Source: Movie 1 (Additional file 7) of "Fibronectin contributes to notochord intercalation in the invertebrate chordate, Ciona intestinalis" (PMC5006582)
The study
The authors characterise the Ciona Fibronectin (Fn) gene and its regulation, and test what it does in the notochord by knocking it down in the notochord lineage and examining fixed and live embryos.

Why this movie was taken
It is a representative early-stage live embryo from the knockdown experiment. The embryo was electroporated with a guide RNA against Fn (U6>FNgRNA6), Cas9 driven by the Brachyury promoter (notochord lineage) and Brac>GFP. Green: GFP in notochord-lineage cells, which becomes detectable around the late neurula stage; here it was incorporated on both sides. Red: FM4-64, staining cell membranes. Single panel, time-lapse confocal projection, one frame every 10 min, 15 frames; printed clock runs from 0 to 2 h 20 min. Scale bar 20 µm. The coloured bar at lower right is a time indicator. No control embryo is shown in this movie.

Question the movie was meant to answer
In an embryo with Fn targeted in the notochord lineage, does the GFP-labelled tissue invaginate, and how do its shape and position change over time?

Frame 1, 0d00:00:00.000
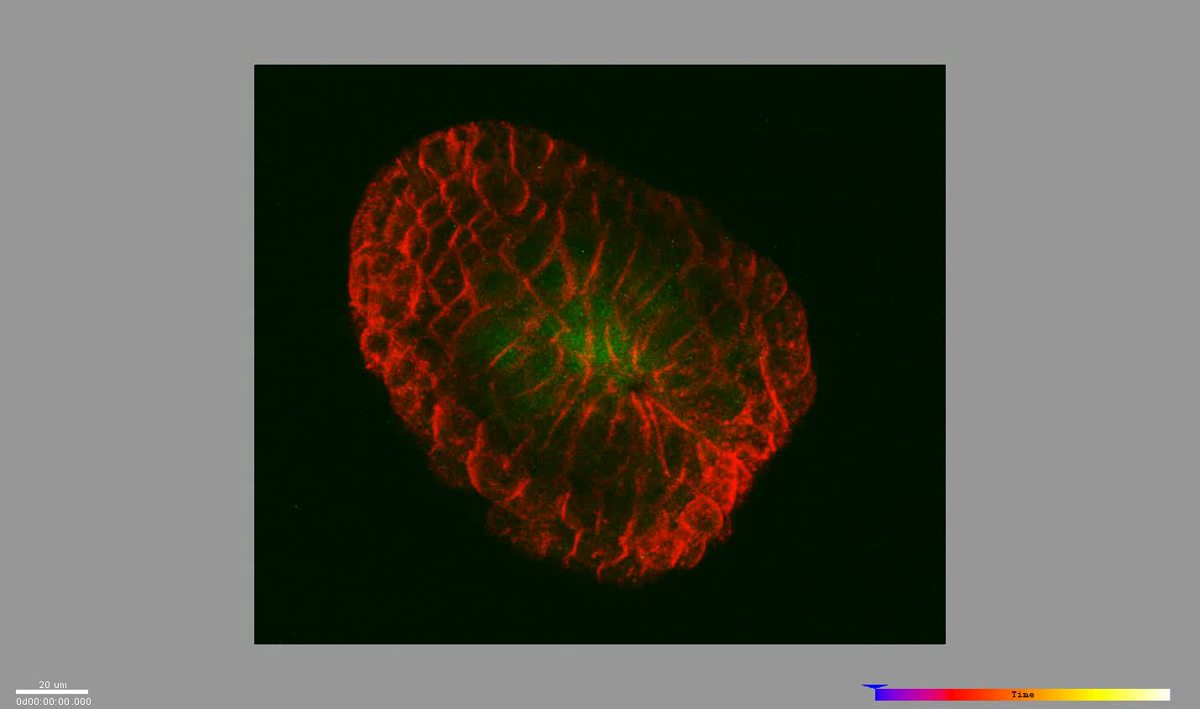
The system is a *Ciona* embryo around neurulation, when a small, fixed set of notochord precursors (40 in a normal embryo) builds the rod that stiffens the future tail. In normal embryos these cells form a plate beneath the neural plate, fold inward, then intercalate across the midline into a single file, lengthening the tail. Fibronectin is a secreted matrix protein that cells generally grip through integrins, so it could give notochord cells traction or mark their boundary with neighbouring tissues. Here Brachyury-driven Cas9 targets the Fn gene in the notochord lineage, testing whether that lineage needs it to invaginate and narrow. GFP reports which cells express the Brachyury reporter; it does not show that Fn is lost, and editing may vary from cell to cell.

At the start, the embryo is still a compact ovoid with no distinct tail. GFP is faint and diffuse, as expected when the reporter is just becoming detectable, and spans a broad central patch rather than a narrow rod. FM4-64 outlines long, narrow cells converging on a small central pit, probably the closing blastopore or an infolding site, while smaller polygonal and rounded cells surround them. Those tapered cells suggest apical narrowing, but one frame cannot show whether the labelled tissue is moving inward.

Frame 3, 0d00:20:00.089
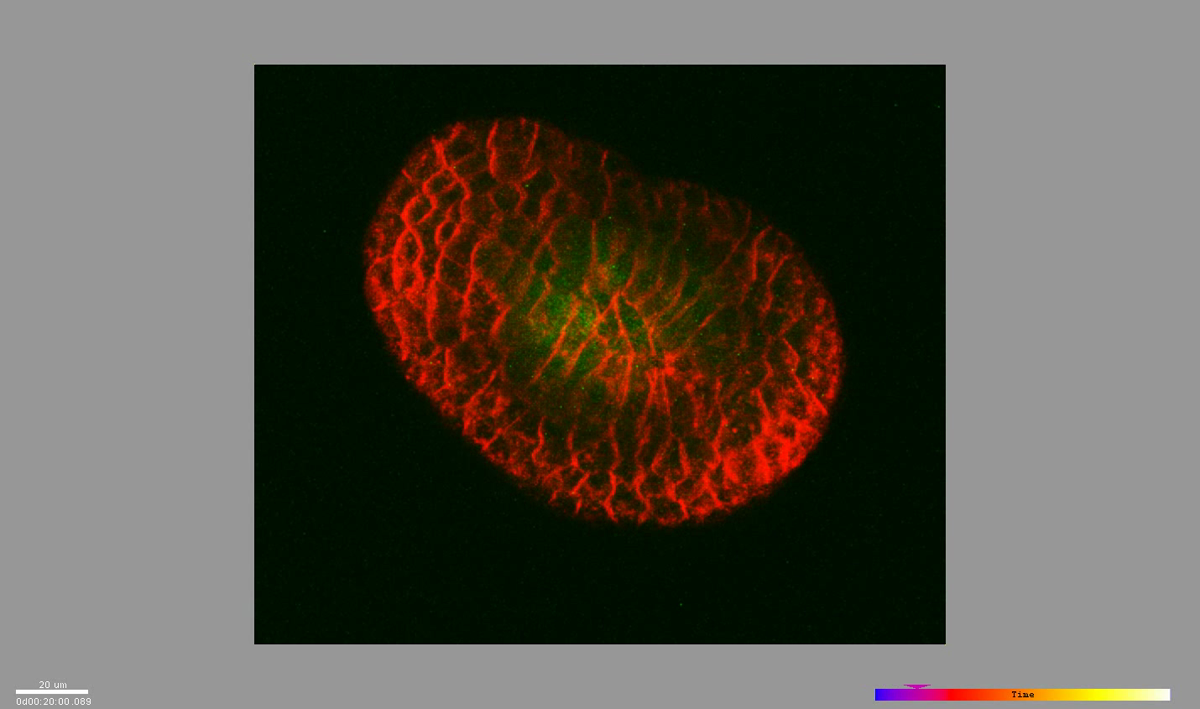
The embryo is narrowing its dorsal groove, and the GFP-labelled lineage lies just beneath it without yet being a rod. The dark pit shrinks within the first 10 minutes as the tapered cells meet in a tight rosette, then is barely visible from the surface. An orthogonal section through this same embryo, published alongside the movie, shows that the groove is not gone: it tightens from a wide notch into a narrow slit by 20 minutes. That fits cells contracting their exposed ends to close the neural groove, perhaps together with the blastopore at its posterior end.

By 20 minutes, many central cell borders run roughly parallel, across the embryo's long axis. Mediolateral elongation of this kind precedes or accompanies intercalation in normal ascidian notochords, but FM4-64 marks every cell, so some of these borders may belong to overlying neural cells. GFP spreads across both sides of the midline. In section, its brightest level moves from about 17 to 22 µm below the dorsal surface, a first hint of inward movement, though thickening neural cells above could add to it. Meanwhile the lumpy outer margin has smoothed, probably as epidermal cells pack together more tightly.

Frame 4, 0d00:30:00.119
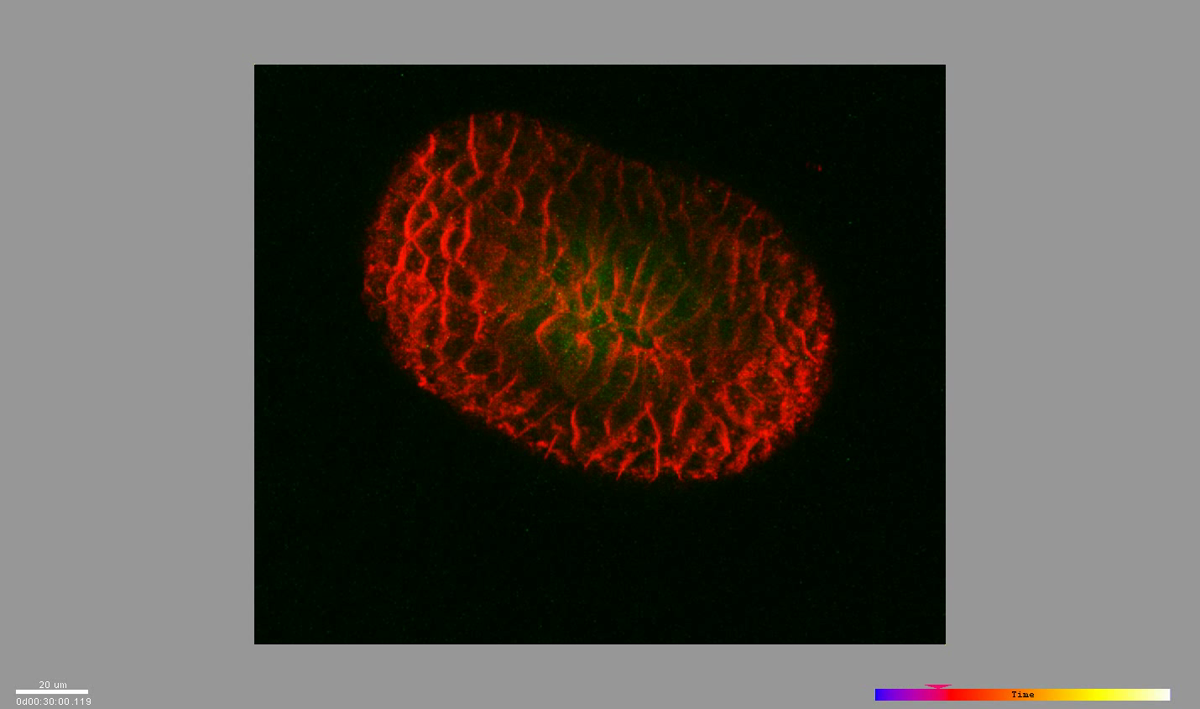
The embryo is gathering its central tissue into a midline seam and roofing over the dorsal groove, as expected for neural folding. The criss-crossing borders of the last frame have given way to two facing sets of long cells, one on each flank, whose narrow ends meet along a short line with several very small cell outlines. Such wedging usually reflects actomyosin contraction at the apical ends, which bends a sheet inward. Because FM4-64 marks all cells, these may be neural plate cells above the notochord rather than the targeted lineage.

A small dark gap remains near the posterior end of the seam. In the companion section of this embryo, the slit of 20 minutes is now a small cavity covered by cells, so at that level the groove has closed over. The body also looks slimmer, about 90 µm across instead of 100 µm, consistent with convergence, although a roll could contribute.

GFP loses about a third of its peak brightness over these 10 minutes while its brightest level in the section lies about 23 µm deep, compared with 17 µm at the start. That fits labelled tissue sinking as the fold closes, though bleaching could also dim it. No discrete rod is visible.

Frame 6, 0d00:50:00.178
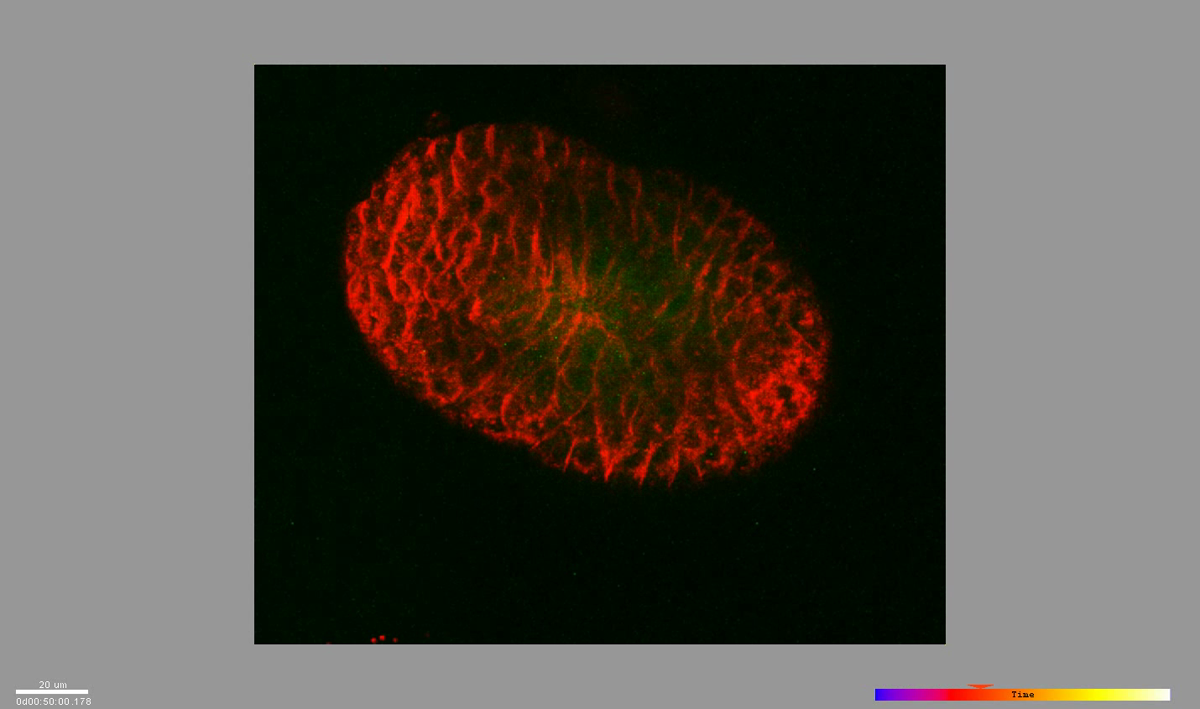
The embryo is drawing the midline seam closed, and the closing point appears to travel along the body axis. The gap at one end of the seam has disappeared by 40 minutes, leaving a tiny pocket farther along. By 50 minutes the long cells converge on a tight focus about 10 µm nearer the broader end. In normal *Ciona* embryos the neural tube zips from posterior to anterior (PMC12752508). This movement fits that process with the broader end anterior, though a roll or change in depth could contribute.

Shallow indentations now lie on both flanks, possibly the first sign of a trunk–tail boundary, but the embryo has barely lengthened. At the broader end, the outlines look smaller and more crowded, perhaps after epidermal divisions.

The notochord lineage becomes fainter and more spread in surface view, with GFP peaking at about half its 20-minute brightness. In the section of this embryo, the closed surface now runs unbroken over a thicker labelled mass whose brightest level lies about 26 µm deep. The lineage therefore seems to be moving inward as the neural seam closes, although it forms no compact rod; bleaching may contribute to the dimming.

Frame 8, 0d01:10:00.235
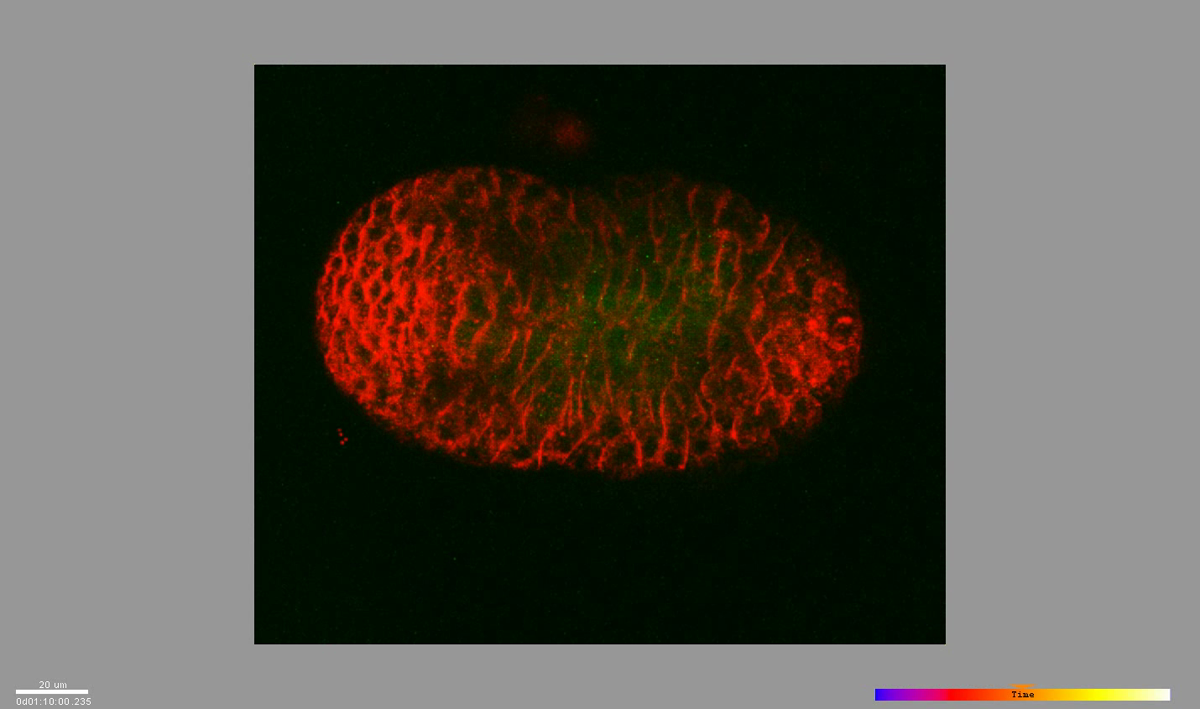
The embryo is starting to elongate, while the tight convergence point of the last frame resolves into a longer midline. The body grows from roughly 145 to 155 µm between its ends, in step with a deeper notch on one flank that probably marks the trunk–tail boundary. A turn within the image plane cannot explain this gain, though a tilt or roll could add to it.

The fan of wedge-shaped cells first spreads toward the broader end, then by 70 minutes gives way to transverse cells facing each other across a faint seam. This supports zippering toward that end, with the neural tissue probably closed here or slipping below the brightest membranes. At the broader end, epidermal cells form a clearer network of small polygons.

Most GFP now lies behind the notch, in the prospective tail, which fits notochord position, but fainter labelled tissue reaches forward into the trunk as a short tongue. The main domain has lengthened along the axis to about 60 µm and is still about 36 µm wide, without a sharp border, so early axis elongation is under way before any compact rod is visible.

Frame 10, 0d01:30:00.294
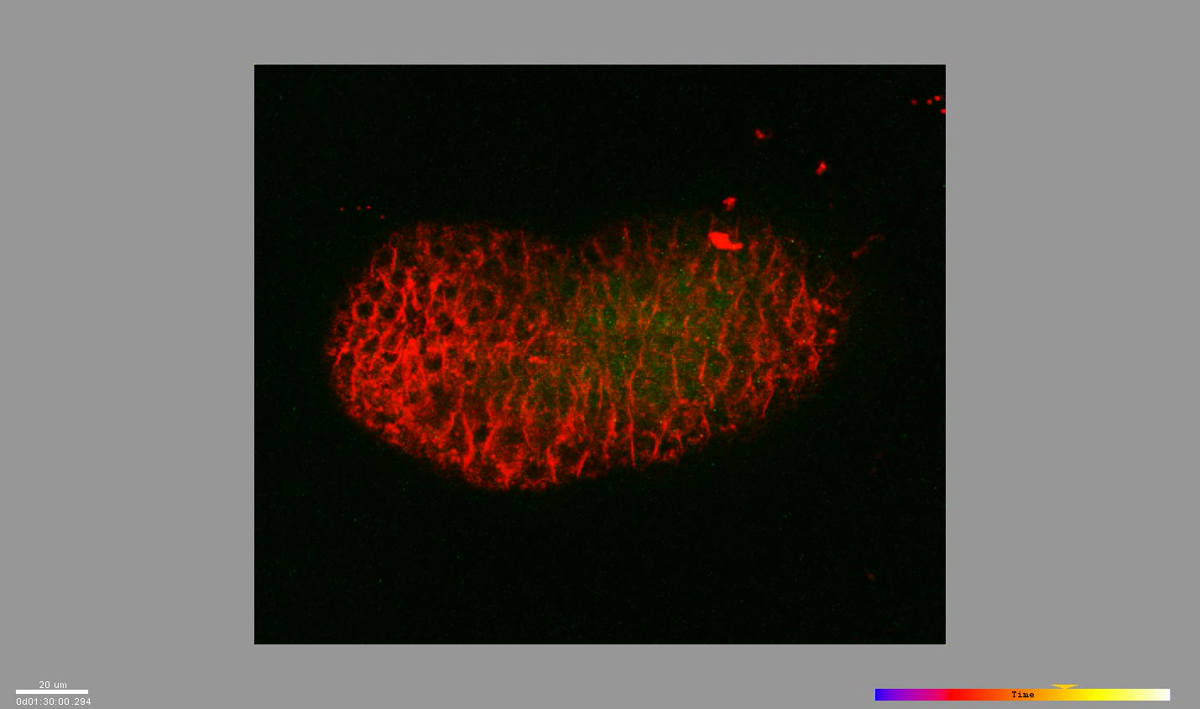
The embryo is now tapering its posterior half into a tail, and its labelled lineage stretches forward from that tail into the trunk. The tail tip becomes more pointed by 80 minutes and is angled toward the notched flank by 90 minutes, while the opposite flank bulges at the trunk. End-to-end length rises to about 160 µm and then returns to about 150 µm as the visible outline loses around a sixth of its area in 10 minutes. Such a loss is too quick for tissue shrinkage, so the embryo has probably rolled or tilted. Normal *Ciona* tails bend ventrally as they extend (PMC7661463); here a roll could bring that bend into view, or the two flanks may be extending unequally.

At the broad end, surface cells draw out into tight transverse rows at 80 minutes, then appear as rounder, looser polygons. That could be tension released as neural closure passes, but a changed view of the epidermis explains it equally well.

GFP is brighter at 80 minutes than at 70, when its dimming had levelled off, so bleaching is not the only influence on its strength. The main domain stays broad in the prospective tail, about 37 µm wide at 90 minutes, with a fainter tongue continuing into the trunk. Long transverse borders cross this region, yet they may belong to overlying epidermis, so intercalation is not established.

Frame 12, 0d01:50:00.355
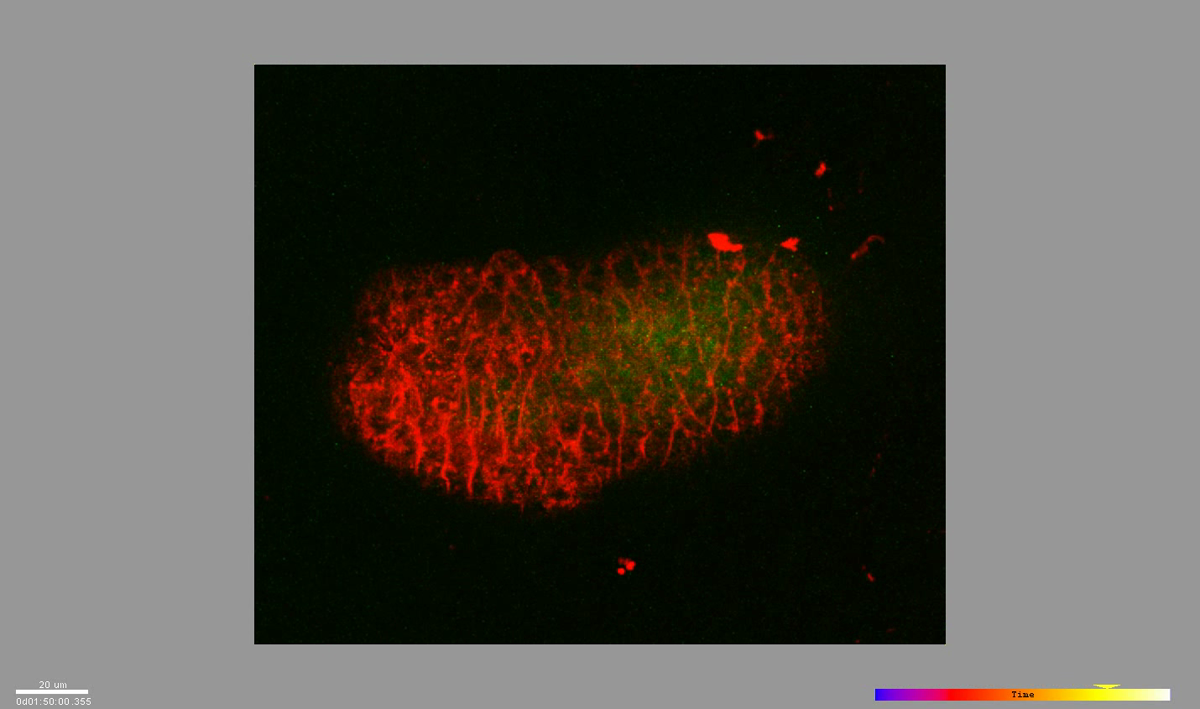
The embryo is separating its labelled tissue into a large tail domain and a small trunk group, while an opening shows near its anterior end. The GFP tongue that ran forward from the tail is still attached at 100 minutes. By 110 minutes a dim gap divides it from the main domain, leaving an oval patch in the trunk. It could be notochord cells left behind, or mesenchyme, where Brachyury enhancers commonly drive ectopic expression (PMC8814421).

A dark pit about 9 by 6 µm opens near the broad, probably anterior end by 100 minutes. By 110 minutes only a small focus with radiating membranes remains, as expected if constricting apical ends draw an anterior neuropore shut. A single appearance could also be a brief change in depth or angle, but it suggests that neural closure was less complete at 70 minutes than I proposed.

The trunk–tail boundary now shows on the opposite flank as a clear step, while the original notch has become shallower. The earlier tail bend was therefore partly a roll or a passing flexure. End-to-end length drops to about 145 µm, so visible elongation has not resumed.

Tail GFP is stronger and more concentrated, narrowing from about 37 µm at 90 minutes to 28 µm. That may be labelled cells converging, reporter build-up or a changed view; it is not yet a thin rod.

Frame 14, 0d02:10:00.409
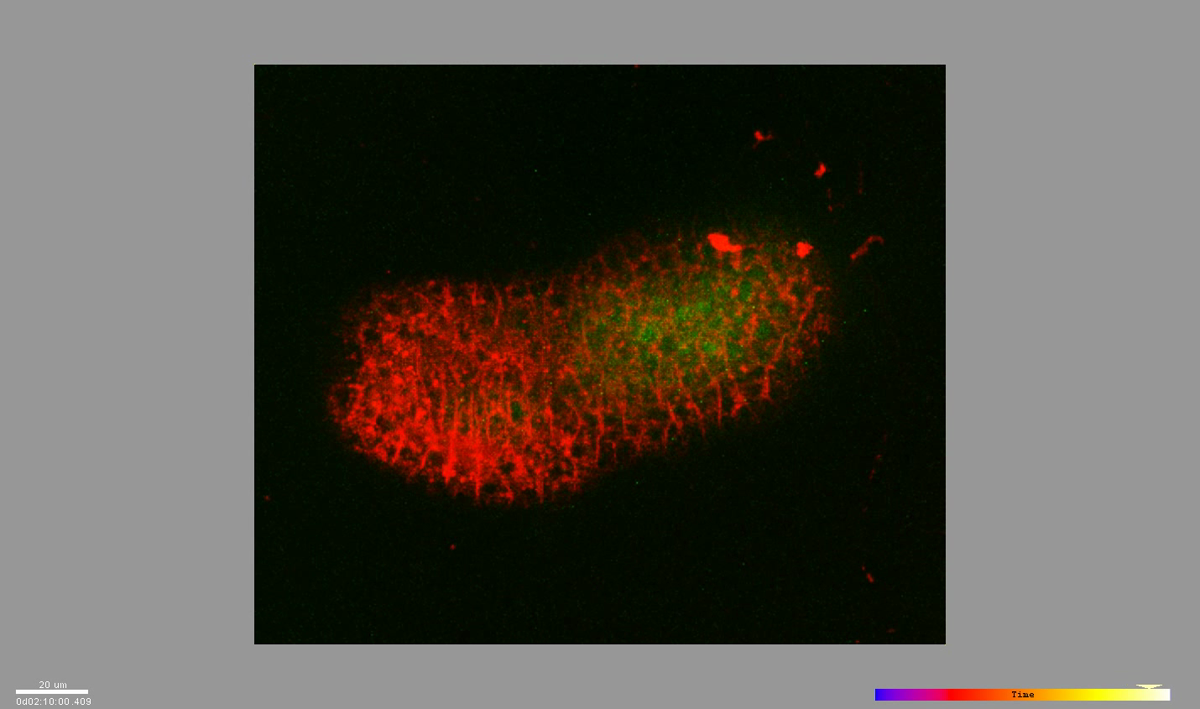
The embryo is separating trunk from tail more clearly, and its notochord lineage is condensing into a brighter, narrower block without forming a thin rod. Tail GFP rises by about a quarter in peak brightness and narrows from 28 to about 24 µm across, by 45 µm long. It fills a little over two fifths of the tail's width. Patchy spots within it suggest individual labelled cells, and its front edge is now sharp. Some convergence therefore seems likely, but a block this wide, in which no single line of cells can be made out, suggests that intercalation is incomplete. Impaired intercalation after Fn targeting would fit; so would slow normal development, or a roll that shows a narrower face.

The bulge on one trunk flank flattens by 120 minutes, and a shallow waist lies behind it by 130, so both flanks now bend at the trunk–tail boundary. End-to-end length stays near 145 µm while the body slims slightly, so this is reshaping with little net extension.

The anterior focus is no longer distinct inside the outline, but a dent in the anterior margin lies close to where it was. The opening may have closed or turned to the edge of view.

In the trunk, GFP forms a discrete oval about 25 by 14 µm, clearly separated from the tail block by unlabelled tissue and about a third as bright above background. It may be mesenchyme or displaced notochord cells.

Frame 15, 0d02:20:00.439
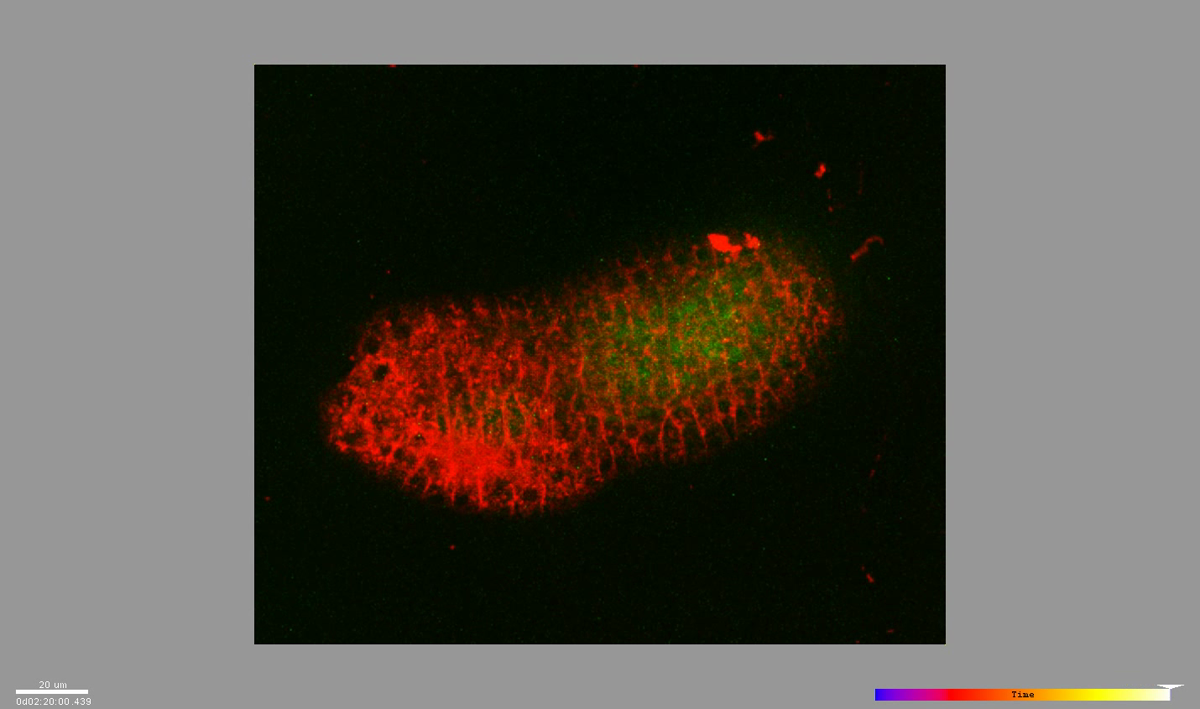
The embryo ends the sequence still shaping trunk and tail, with its GFP-labelled notochord lineage held in a compact block several times longer than any single cell outline and not resolved into a rod. The tail block stays about 24 µm wide and nearly 50 µm long, almost unchanged over the last 20 minutes and no brighter than at 130 minutes. The gathering of labelled cells seen before has therefore slowed or paused. Losing Fn-based traction or boundary cues could hold cells at this stage, but without a matched control, delayed development or imaging damage remains possible. The waist between trunk and tail persists, and end-to-end length reaches about 150 µm, a small gain that a slight tilt could produce.

A small dark spot about 5 by 3 µm, ringed by bright membrane, appears near the anterior end. It could be the neuropore, seen again after being hidden, or a small cell cut through its interior, so complete neural closure cannot be assumed.

Membranes on one trunk flank merge into a denser FM4-64 patch, perhaps because cells pack or constrict there, though dye uptake or overlapping layers could do the same. The trunk GFP oval beside it keeps its size and stays apart from the tail domain. Its position off the tail block's line makes off-lineage expression in mesenchyme somewhat more plausible than a continuous anterior notochord.

